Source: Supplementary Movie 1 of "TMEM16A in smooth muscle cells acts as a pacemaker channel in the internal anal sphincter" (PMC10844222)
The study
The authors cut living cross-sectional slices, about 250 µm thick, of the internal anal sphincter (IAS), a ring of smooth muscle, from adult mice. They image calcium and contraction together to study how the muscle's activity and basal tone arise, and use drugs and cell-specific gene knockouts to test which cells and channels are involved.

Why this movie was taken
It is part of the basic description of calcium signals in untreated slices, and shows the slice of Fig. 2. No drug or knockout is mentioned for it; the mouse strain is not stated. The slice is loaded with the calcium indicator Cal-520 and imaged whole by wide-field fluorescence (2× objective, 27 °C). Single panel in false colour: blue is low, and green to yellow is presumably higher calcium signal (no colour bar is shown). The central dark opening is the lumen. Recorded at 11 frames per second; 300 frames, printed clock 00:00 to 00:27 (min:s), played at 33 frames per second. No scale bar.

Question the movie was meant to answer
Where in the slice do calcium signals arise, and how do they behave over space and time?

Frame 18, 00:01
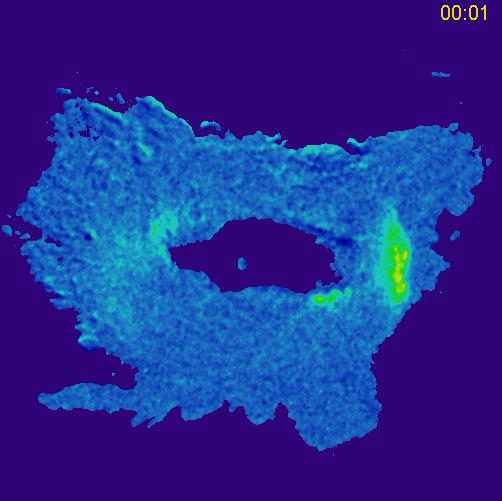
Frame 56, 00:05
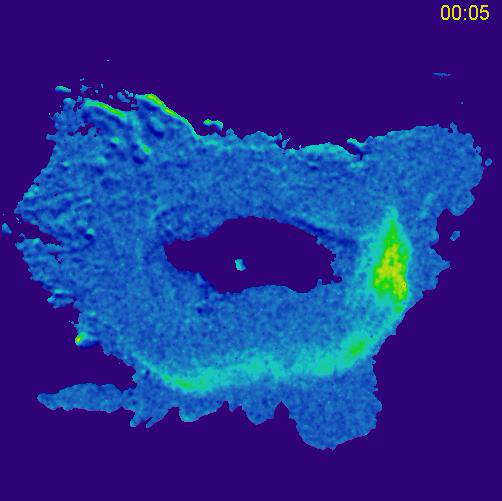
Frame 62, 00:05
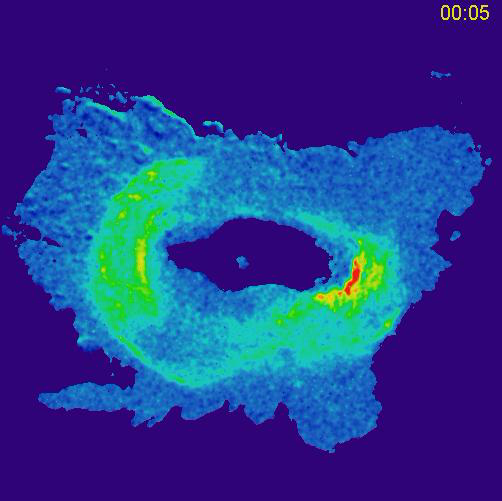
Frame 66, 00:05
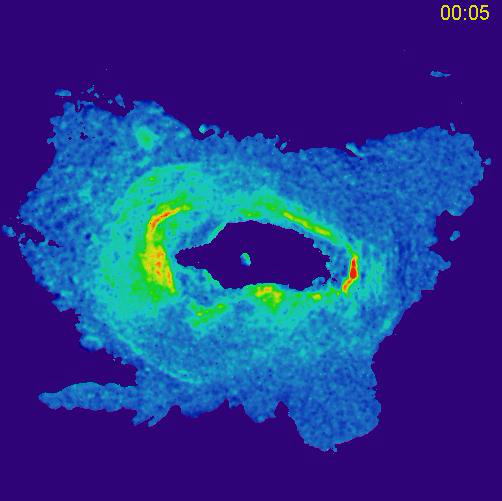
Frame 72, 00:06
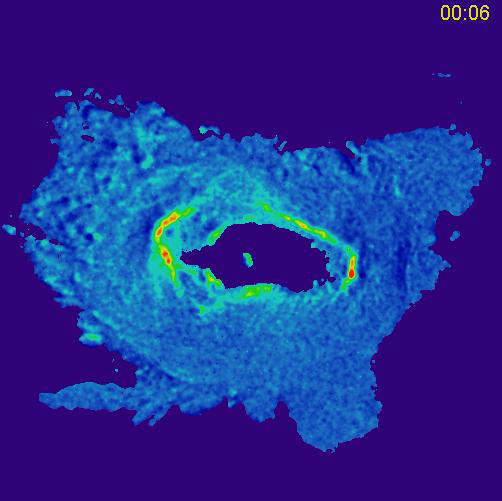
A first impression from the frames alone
Segments with different periods drift into phase, giving near-ring-wide events about every 9.5 s. Seen: the arc repeats about every 2.4 s, the bundle about every 3.0 s and the pointed end about every 3.3 s. Most of the ring is active together only near 5, 15 and 24-25 s. Both gaps hold four arc cycles and three pointed-end cycles, and the bundle's delay behind the arc slips from about 0.2 to 0.6 to 1.2 s. Inference: several weakly coupled oscillators beat against each other, so large events need no separate master trigger. Known: gap junctions can couple smooth muscle cells. Only three events are available, and an apparent skip follows frame 278.

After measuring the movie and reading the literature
Ring-wide sphincter waves enter rested left end
In one slice of mouse anal sphincter, three patches beat at different rates, and all three near-whole-ring calcium waves seen came when the wave from the lower arc ran into the left end after that end had been quiet for about three seconds, whatever the right-hand patch was doing.

What is missing comes first. No cut, pacing or gap-junction block can be done on a movie, so coupling is untested, and the timing test for locking had almost no power at the jitter present (0.17 at 2 frames). There are three large events in one slice.

What is seen: the lower arc peaks every 2.38 s, the right bundle every 2.93 s and the left end every 3.23 s. Nearly the whole ring is active around frames 65, 167 and 274. This holds for thresholds of 9 and above; at 6 another moment reaches 0.92. Both gaps contain four arc and three left-end cycles. The reader's counts stand.

The reader's account, segments drifting into phase, does not. The bundle leads the left end by 8 and 15 frames in the first two events and trails by 5 in the third. Arc and bundle coincide at frame 217 with no ring wave. Left end and arc peak 4 frames apart at 237 and 241, as close as in the large events, again with no ring wave; there the left end went first.

Direction and recovery fit better. In 3 of 3 large events the outer wave passes from arc to left end to top. The last left peak lay 31-39 frames before the arc peak. After about 17-23 frames the left end followed late and moderately (3 beats); at 18 or fewer the arc did not drive it (5 beats). The one overlap, 17 frames, spans the jump and becomes about 23 once missing frames are added (inferred). Left-end amplitude falls with lag behind the arc in nine events (-0.92 outer, -0.96 inner), and still in the six smaller ones (-0.83, -0.89); bundle timing and arc amplitude do not predict it.

Measurements against this: the left end's own preceding interval is a poor predictor (p 0.40), lag and recovery are not independent, and the inner wall in event 2 shows more than one front. A stretch trigger is not excluded, since the lumen is widest before each event. Lumen closure is large in three events (27-30%) and small in five (4-12%), not graded.

The frame jump at 278-279 follows the third event's arc and left peaks.

The paper already says that these pacemakers are autonomous, rarely in phase, converge in this movie and vary local amplitude. Fig. 1e shows large events 9.1-11.8 s apart, so 9.5 s is no fixed period; Fig. 2c shows the large-medium-small-large run. Beating and dropped waves between weakly coupled gut oscillators are known in mouse intestine. Left as new is the 4:3 grouping and lag rule in this slice. The 2.5-minute recording could test it.

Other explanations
1. Reader's version, all segments beating into phase. For: distinct periods; two-clock beat predicts 9.1 s against 9.5 s measured, but this is nearly circular. Against: bundle out of phase in event 2; frame 217 and 237/241 coincidences without ring waves. About 8%.
2. Left end fires on its own clock in the large events and merely merges with the arc wave (symmetric coincidence). For: left peaks fit a steady clock with most residuals under 4 frames; inner onset of event 2 is not a single front. Against: outer front continuous in 3 of 3; size follows signed, not absolute, lag. About 15%.
3. Separate slow or stretch trigger. For: lumen is widest before each large event. Against: no new start site; the pause itself would widen the lumen. Not excluded. About 8%.
4. Artefact (jump, motion, display, light spread from the arc). Against: events 1 and 2 are far from the jump; amplitude at the left end does not follow arc amplitude. About 4%.

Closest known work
Nearest: PMC7494877 (opened): mouse small intestine, where weakly coupled oscillators lose synchrony, contraction amplitude waxes and wanes at the beat frequency, and every few waves terminate. Same: beating amplitude and dropped waves between neighbours of different frequency. Differs: intestine, contraction maps, frequency steps along a tube; here calcium in a ring.
PMC10844222 (source, opened): same slice; several autonomous pacemakers, converging waves, variable amplitude; no phase analysis found.
PMC4740389 (opened): coupled-oscillator model of intestine with an early refractory and late advance phase response; same principle, a model.
PMC7316801 (opened, passages): mouse IAS interstitial cells; neighbouring Type II cells synchronised; cell scale.
PMC8517141 (not opened; abstract opening only): gap-junction coupling in a smooth-muscle syncytium.
Left as new: in one sphincter slice, the 4:3 grouping and the arc-to-left lag rule.

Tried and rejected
- Locking index (4:3 and others): not significant; positive control shows power 1.0 at 0.5-frame jitter, 0.76 at 1, 0.17 at 2, 0.05 at 3, so uninformative here.
- Absolute nearest arc lag, bundle lag and arc amplitude as predictors of left amplitude: none significant.
- Left preceding interval as predictor: rho 0.38, p 0.40.
- Graded squeeze: rho -0.74 over 8 events, but -0.10 without the three large ones; dropped from the claim.
- Independent jittered clocks gave both gaps within 3 frames of 104.5 in 0.4% of runs; criterion chosen after seeing the data, not used.
- Left-started events resetting the arc: intervals 25 and 24 against about 26; too small.
- Plain Wenckebach block alone: the third left beat of each group starts at the left end and runs back.

